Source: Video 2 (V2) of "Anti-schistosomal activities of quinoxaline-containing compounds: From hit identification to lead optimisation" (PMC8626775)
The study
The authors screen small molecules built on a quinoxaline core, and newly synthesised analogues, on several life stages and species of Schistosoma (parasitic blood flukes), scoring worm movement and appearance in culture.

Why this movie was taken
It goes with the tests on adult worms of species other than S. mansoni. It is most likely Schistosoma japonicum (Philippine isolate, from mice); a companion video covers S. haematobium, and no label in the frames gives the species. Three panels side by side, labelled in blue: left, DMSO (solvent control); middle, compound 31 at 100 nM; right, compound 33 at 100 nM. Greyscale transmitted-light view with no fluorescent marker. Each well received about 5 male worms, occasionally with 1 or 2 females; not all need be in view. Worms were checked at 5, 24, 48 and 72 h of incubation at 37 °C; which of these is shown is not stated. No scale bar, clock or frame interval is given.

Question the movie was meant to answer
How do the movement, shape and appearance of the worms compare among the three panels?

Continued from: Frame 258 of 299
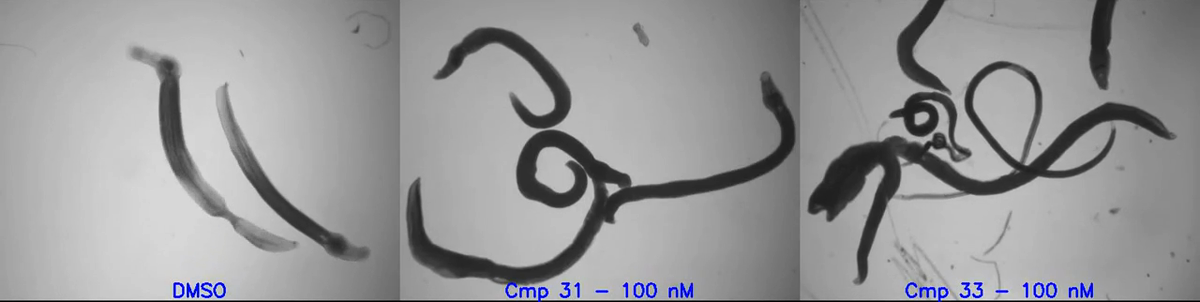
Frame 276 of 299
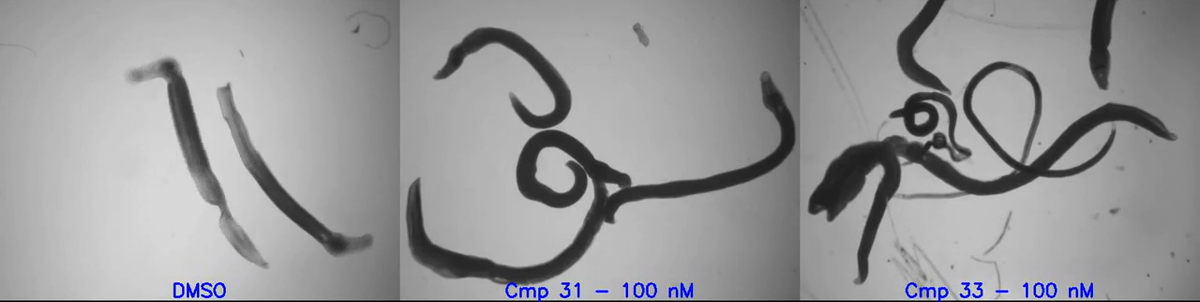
The upper DMSO male straightens its trunk and brings its tail blade nearly into line, probably as longitudinal muscle relaxes on the inner side of the bend. Its forebody first shortens, then reaches out again at about a right angle, pivoting on an almost fixed ventral sucker region. The dark part of the trunk advances toward the neck, leaving only a short pale stretch. Flanks closing progressively over the canal would explain this, but the oblique border and the denser tissue along one margin also fit a roll. The neck narrows and persists as the body straightens, so it does not depend on the bend; whether squeezing or twisting forms it is still open.

The lower male bows its hind body slightly, and its pale flanks become stepped and notched again, supporting a reversible local contraction or flank movement. Its forebody also pulls in, then swings and re-extends around the sucker region.

With compound 33, the slender loop stops its long shift and starts to move back, while the folded worm's hanging end comes to rest. A reversal is a little easier to explain by muscle than by steady drift, but fluid motion remains possible. The compound 31 worms hold their postures.

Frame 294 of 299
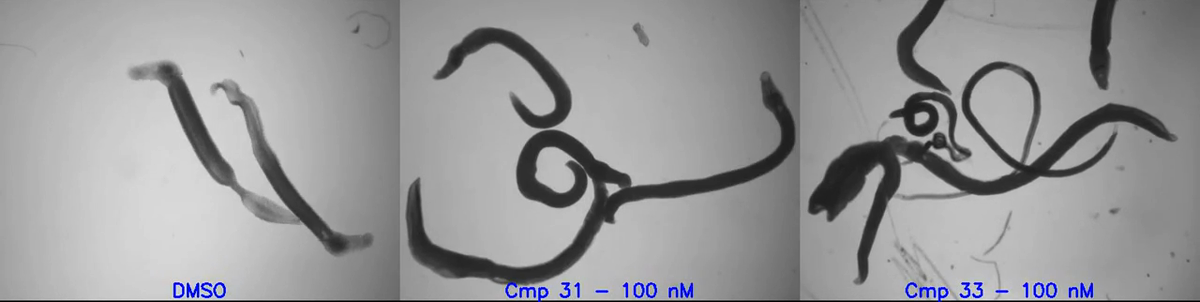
The upper DMSO male swings its tail through a wide arc toward its neighbour by adding a gentle bow to its trunk and flexing at the narrow neck, while its ventral sucker region hardly moves. Longitudinal muscle probably shortens on the side facing the neighbour. The tail blade stays pale and face-on, and its tip ends at or over the other worm's body; contact is unproven. Dark tissue now reaches almost to the neck, leaving a small pale pocket along one margin. Flanks closing over the canal or a roll could still explain this. The neck stays narrow as it flexes, so squeezing and twisting both remain possible.

The lower male hooks its tail tip and pinches in just ahead of it, while its streaked flanks become wavy, showing fine local muscle control.

With compound 33, the slender loop drifts part of the way back and widens slightly while the thick worms stay nearly still. The compound 31 worms hold their postures, with one tail tip still shifting faintly. At 100 nM, both groups lack the bending and reaching seen in DMSO, but slow, small shifts persist, most clearly with compound 33, so the worms are nearly rather than completely still. This cannot separate paralysis from death.

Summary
Adult schistosomes move by balancing circular muscle, which lengthens the body, against longitudinal muscle, which shortens and bends it. Nerves set this balance region by region. No clock is shown, so times are frame numbers; each image is held for six frames, giving 50 distinct images.

The two DMSO males stayed active throughout. Their forebodies repeatedly reached, shortened and flipped around a nearly fixed ventral sucker region, probably an anchor. The upper male unfolded by frame 30, held its tail in a hook or loop from 54, wound it tight (96–102), opened it and lengthened strongly (114–126), rewound it (138) and released it (150). It held a narrow neck ahead of its tail from about 210 to 294. The lower male raised its hind body across its neighbour (156), shortened (to about 222), then lengthened again (258) and hooked its tail (294). Its visible length ranged almost twofold, though tilt contributes.

The compound 31 worms held every hook and coil; only one worm's ends, mainly its tail tip, wavered slightly. The compound 33 worms were nearly still at first, but the slender loop began to creep at about frame 108, shifted mostly between 160 and 260 by about one and a half times its own width, then moved partly back. From about 160–190, one thick worm's end dipped and paled, and the hanging end of another swung by about half its width. Debris stayed fixed, so this was not stage drift.

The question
DMSO males bend, stretch, roll and change opacity, as frames 1, 102, 138, 216 and 294 show. Compound 31 worms are dark and keep the same curved postures in all five. Compound 33 worms are also dark, with thick bodies and slender loops, and move little: the loop, a hanging end and one thick worm's end shift slowly, mainly in the second half. From one image to the next, the area that changes in the DMSO panel is typically over 20 times that in either treated panel.

The movie clearly shows far less movement with both compounds at 100 nM. It answers shape and appearance only partly: the treated worms look more opaque and fixed, but their starting state is unseen and worms are few. It cannot establish death, recovery, onset or which compound is stronger.

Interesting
1. The slender, probably female, worm with compound 33 may retain weak movement. Its loop shifts as a whole, reverses late and ends slightly larger. In a companion movie of the same test, slender worms with compound 31 visibly swing and curl while the thick males mostly hold C shapes or rings, so females might be less affected. Thick worms shift here too, and passive pulling or fluid motion is possible. Confidence is low to moderate. Test with longer, magnified recordings of separated sexes, plus viability staining.

2. Treated worms hold curved, dark bodies instead of lying limp and pale. This could mean sustained contraction, or curves left after muscle failure. In other work, 100 nM of praziquantel's active form causes rapid spastic paralysis of adult schistosomes [PMC6901322], but nothing here shows that these compounds act that way. The near-stillness is certain; the cause is not. Test by measuring body length from dosing, muscle calcium and ATP, then washing out the compound and stimulating the worms.

3. The upper DMSO male keeps a narrow neck while its trunk bends and straightens (about frames 210–294). Local circular muscle contraction, a twist, inturned flanks or old damage could explain it. Its persistence is clear, its cause uncertain. Test with side-view imaging, muscle staining and a brief muscle relaxant.

